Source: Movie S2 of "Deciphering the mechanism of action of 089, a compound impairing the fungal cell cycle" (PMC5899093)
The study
The authors investigate how 089, a small synthetic bicyclic molecule, acts on fungi, using budding yeast for genetic and expression profiling and then testing pathogenic fungi, including the mould Aspergillus fumigatus.

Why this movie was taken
It is one of four replicate films of treated cells (S1-S4); S5-S8 are the DMSO solvent controls. A. fumigatus A1160 conidia (spores) expressing GFP-labelled histone H1 (H1-sGFP, green, meant to mark nuclei) were grown in Sabouraud medium for 6 h at 37 °C to let them germinate, then given 0.4 mM 089. The paper also says that 089 particles are autofluorescent; the colour is not stated. Single panel, green over a grey image of the cells. Timing is unsure: the supplement and methods say one image per hour for 6 h, the results say every 10 min starting 90 min after treatment. The file has 10 frames, with no clock or scale bar. Treated condition assigned from file number and caption.

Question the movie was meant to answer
What happens over time to the shape and length of the germinated cells, and to their nuclei, in the presence of 089?

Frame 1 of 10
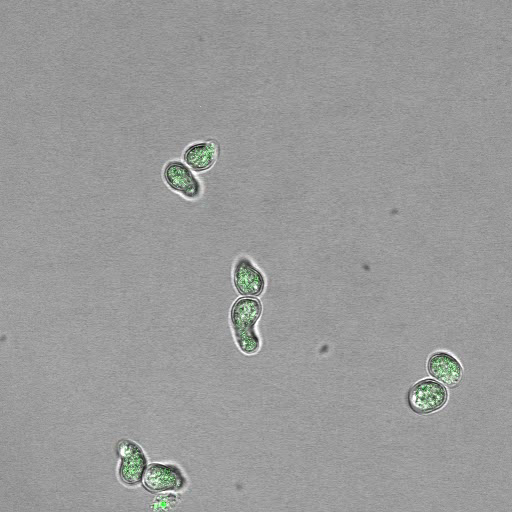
Aspergillus fumigatus conidia leave dormancy in two steps: the spore takes up water and swells evenly, then picks one site on its cortex and pushes out a germ tube. From other work, the tube extends because actin and microtubules carry secretory vesicles to the tip, where new membrane and wall are added while turgor drives expansion. Nuclei meanwhile divide without immediate cell division and spread into the tube, so H1-sGFP would normally show several compact bodies per cell. The experiment asks whether 089 stops this polarised growth and what becomes of the nuclei.

The spores are caught around that switch. The pair farthest to the right is still swollen and ovoid, while most others have a short bump or taper at one end; the lower cell of the central pair is furthest along, with a blunt tube about as long as its spore body. All have therefore swollen, and most have polarised, but how much happened before 089 arrived is unknown.

The nuclear pattern is already missing: H1-channel signal is fine speckle throughout the cytoplasm of every cell. In the DMSO films, germlings at the first frame already hold several bright, round H1-sGFP nuclei each, and the other treated films show the same diffuse speckle as this one. So 089 treatment probably abolished visible nuclei before filming, by dispersing the histone or by nuclear breakdown; autofluorescence or 089 itself may supply some of the remaining signal. The brighter, ragged body beside the lowest pair may be a damaged cell or a compound aggregate, although similar signal-bearing debris also turns up in a DMSO film.

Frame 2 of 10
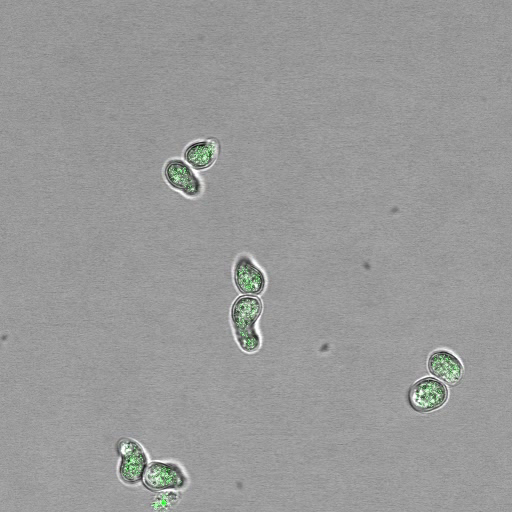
The germ tubes did not extend over this interval. The longest tube, on the lower central cell, keeps its blunt tip and length, the short bumps on the other germlings have not advanced, and the ovoid pair has neither swollen further nor picked a growth site. The outlines stay smooth and full, so the cells have not burst or collapsed, and turgor is probably still held; net addition of wall and membrane is what is missing, whether because delivery to the tips failed or because growth stopped altogether. One interval is already informative whatever its length: established tubes in the DMSO films advance by about half a spore width between frames, whereas this tip moves by less than 3% of one. That contrast ties the arrest to treatment with 089.

No compact nuclei have appeared. The fine grains match only weakly between frames within unchanged cells, so much of the grain is probably noise on a diffuse cytoplasmic signal rather than fixed structures. The brightest patch in the ragged body persists, so it is a real source, though still unidentified.

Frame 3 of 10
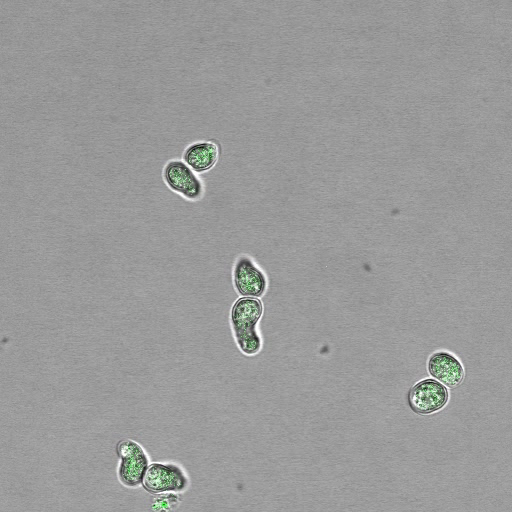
The germlings again did not extend. The longest tube, on the lower central cell, keeps the same length and blunt tip, the short bumps have not advanced, and the ovoid pair is still unpolarised. All cells shift together by the same small amount, which is stage drift, not movement.

Two quiet intervals in a row strengthen the case for stalled tip growth. Swollen A. fumigatus conidia are typically about 5 µm across, and young tubes often grow several µm per hour, so even twenty minutes would probably show some advance; two hours certainly should. The walls stay smooth and the cells full, so growth has stopped without lysis, although this cannot tell a living, arrested cell from one that died intact.

Bright inclusions, perhaps vacuoles or lipid, stay in place at the bump of the lower-left germling and the base of the upper central cell, hinting at little internal rearrangement. H1-sGFP still resolves no compact nuclei, so division cannot be judged.

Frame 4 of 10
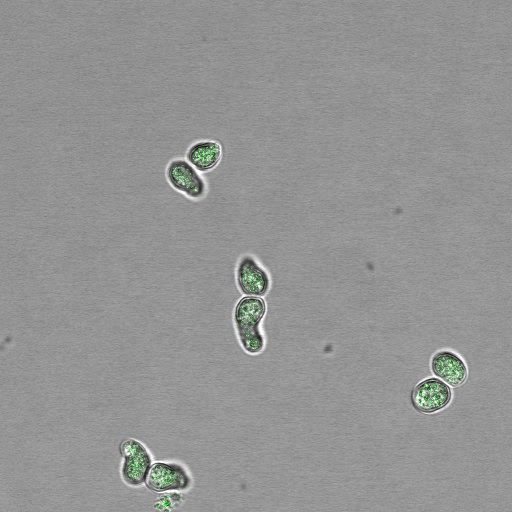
The germlings remain stalled. The lower central cell has not lengthened its tube, the short bumps have not advanced, and the ovoid pair still shows no growth site. That is three intervals without extension in cells at different stages. Elongation of existing tubes is blocked; whether new tubes are blocked too rests on two ovoid spores that might simply germinate late. Normal-looking outlines still cannot separate living arrest from death without lysis.

The lower central cell does keep one uneven feature: H1-channel signal is about 2.5 times denser in the rounded tube tip than in the neck behind it, in this frame and the last. Individual grains still flicker, but this regional pattern holds, so some signal follows real cell contents. The tip patch has no sharp edge, unlike the round nuclei that enter tubes in the DMSO films, so cytoplasm or 089 excluded from a vacuolated neck is at least as likely as a nucleus.

The ragged body has dimmed by nearly a third since the last frame while dark rims have thickened around several cells, so a focus shift probably explains it better than loss of its contents.

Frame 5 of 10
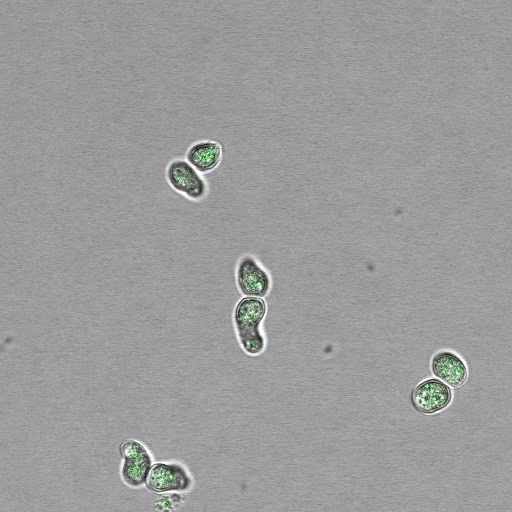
The germlings are still not growing, now over four intervals. The lower central cell keeps its tube length and blunt tip, the short bumps have not advanced, and the ovoid pair remains unpolarised. If those spores are about 5 µm across, any tip advance is well under half a micron, so even forty minutes amounts to near-complete arrest.

Ten-minute spacing fits best. Ten frames do not match hourly images for six hours, which would give about seven. One germling in a DMSO film also holds eight nuclei through its first four frames and divides them only by the fifth, while A. fumigatus nuclei divide about every 45 min in other work (PMC7345704); hourly frames should have shown a doubling at nearly every step. If so, treated nuclei of normal appearance should have divided about once by now, yet none can be resolved.

In the lower central cell, H1-channel signal weakens in the tip and nearly halves in the neck, while the spore body stays the same. The tip patch therefore stands out more without gaining signal, and the tube may simply be leaving focus; nucleus versus trapped cytoplasm or compound stays unresolved. The intact outlines still give no sign of lysis.

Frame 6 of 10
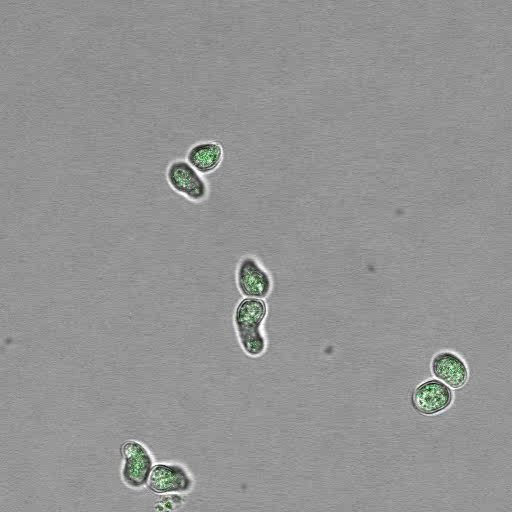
The germlings stay arrested through a fifth interval, and the arrest covers more than tip growth. The lower central cell has neither lengthened its tube nor ballooned at the tip, the short bumps are no wider, and the ovoid pair has not enlarged; the cells only drift together. In other work, Aspergillus hyphae whose actin is disrupted lose polarity and swell at the tips (PMC4640809), and a weakened wall tends to bulge or burst. Neither happens here, so a general stop in growth, such as lost energy supply or biosynthesis, or death with an intact wall, fits at least as well as failed delivery to the tips.

H1-channel signal still forms no compact nuclei. The tip patch in the lower central cell keeps its reduced brightness. Since the first frame signal has fallen by about a third in the tube tip and in the tapered lower cell of the uppermost pair, but has risen modestly in the lower ovoid spore. Focus could produce such mixed changes, and there is no shared rise that would suggest steadily accumulating fluorescent compound; 089 could still enter without fluorescing in this channel.

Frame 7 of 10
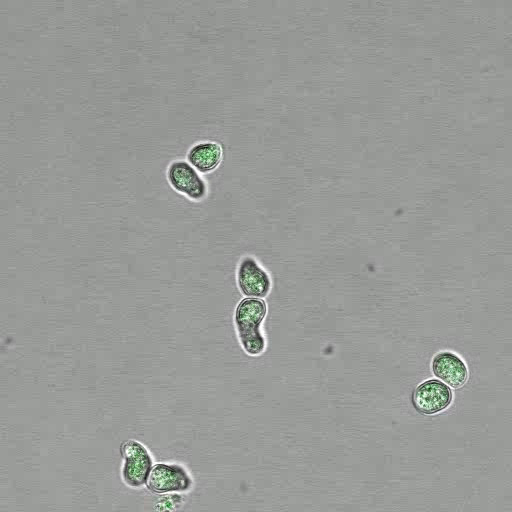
The germlings remain arrested through a sixth interval. The lower central cell keeps its tube length, blunt tip and sparse neck, the short bumps have not advanced, and the ovoid pair has neither enlarged nor polarised. With no late recovery so far, a brief stress pause becomes less likely; a sustained block or death with an intact wall both remain possible. Tubes in the DMSO films extend by several spore widths over the same number of frames, so the treated cells are not merely in an unfavourable chamber phase.

H1-channel signal stays grainy and still resolves no nuclei. The ragged body beside the lowest pair brightens again at its centre after dimming over the previous frames, although its granules look less distinct. A loose cluster of cell debris or compound that tilts or shifts in focus would do this; a body steadily breaking down or losing its contents would not be expected to regain signal.

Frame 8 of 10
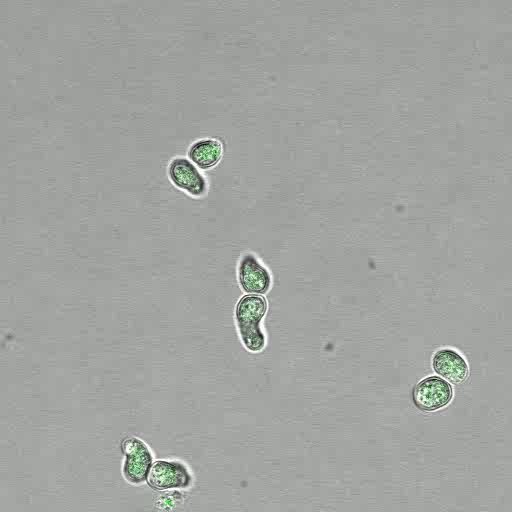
The germlings remain arrested through a seventh interval. The lower central cell keeps its tube length and blunt tip, the short bumps have not advanced, and the ovoid pair is neither larger nor polarised. The bright inclusion in the bump of the lower-left germling also stays in place. That fits weak internal transport, though organelles could move and return between such sparse images.

The ragged body beside the lowest pair brightens further at one spot, the same one that dominated it at the start, and the dark rims of nearby cells thin slightly. This supports a focus change and not a change in the body itself.

H1-channel signal still resolves no nuclei. The tip patch of the lower central cell stands out less because a little signal returns to the neck, while the tip itself does not change; image compression also blurs signal boundaries here. The partition is therefore weak evidence for a nucleus in the tube.

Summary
*Aspergillus fumigatus* conidia germinate by swelling evenly, then polarising one cortical site and extending a germ tube. In other work, vesicles carried along the cytoskeleton supply membrane and wall to the tip, turgor drives expansion, and nuclei divide and move into the tube.

These spores had swollen before frame 1, and most had made a short bump or taper. Only the lower central cell had a tube about as long as its spore body. From frame 1 to 10, no tube or bump advanced, the ovoid pair neither enlarged nor polarised, and no outline burst or collapsed. At ten-minute spacing, which fits better, that is about 90 to 180 min after treatment; at hourly spacing it would be nine hours. In the DMSO films, established tubes advance by about half a spore width per frame. Growth had therefore probably stopped before filming. Living arrest and death inside an intact wall look the same here. H1-sGFP showed only diffuse cytoplasmic speckle throughout.

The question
For shape and length the answer is clear: the germinated cells kept both, without tip extension, swelling or lysis. Frames 1, 5 and 10 show this best in the lower central cell and the ovoid pair. The DMSO films S5 and S6 attribute it to 089: their tubes lengthen by several spore widths, and a rounded, scarcely polarised spore pushes out a new tube. The other treated films (S1, S3, S4) show the same arrest. The start of the effect was not filmed.

For nuclei, the finding is absence. No compact H1-sGFP bodies are visible in any frame here or in the other treated films, whereas DMSO germlings show several bright round nuclei each from frame 1, and these multiply and spread along the tubes. Treatment therefore removed the normal nuclear pattern by the first frame, and nuclear number, division and position cannot be followed. Whether the histone dispersed, the nuclei broke down, or nuclear signal faded beneath autofluorescence or 089 fluorescence remains open.

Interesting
First, the cells stopped without ballooning, although actin inhibitors swell *Aspergillus* hyphal tips in other work (PMC4640809). Together with the lost nuclear pattern, this could mean a general block in energy or biosynthesis, or death. I am confident of the absence of swelling, not of the cause. Washout regrowth, propidium iodide and an ATP assay would test it.

Second, the lower-left germling carries a bright inclusion inside its bump in frames 1 to 10. A growing apex is normally packed with vesicles, so a vacuole or lipid body there could mean lost apical organisation. It is one cell and partly a focus effect, so my confidence is low. CMAC and BODIPY staining, with Lifeact for actin, would test it.

Third, the ragged body beside the lowest pair has the brightest signal. One spot dominates it in frames 1 to 3, fades to about a third by frame 6 and recovers by frame 8, as the focus on the cells also shifts, so this is probably not breakdown. It could be a broken germling or an 089 aggregate, but similar debris in a DMSO film shows that compound is not required. Imaging 089 alone and with an untagged strain, plus a DNA stain, would separate these.

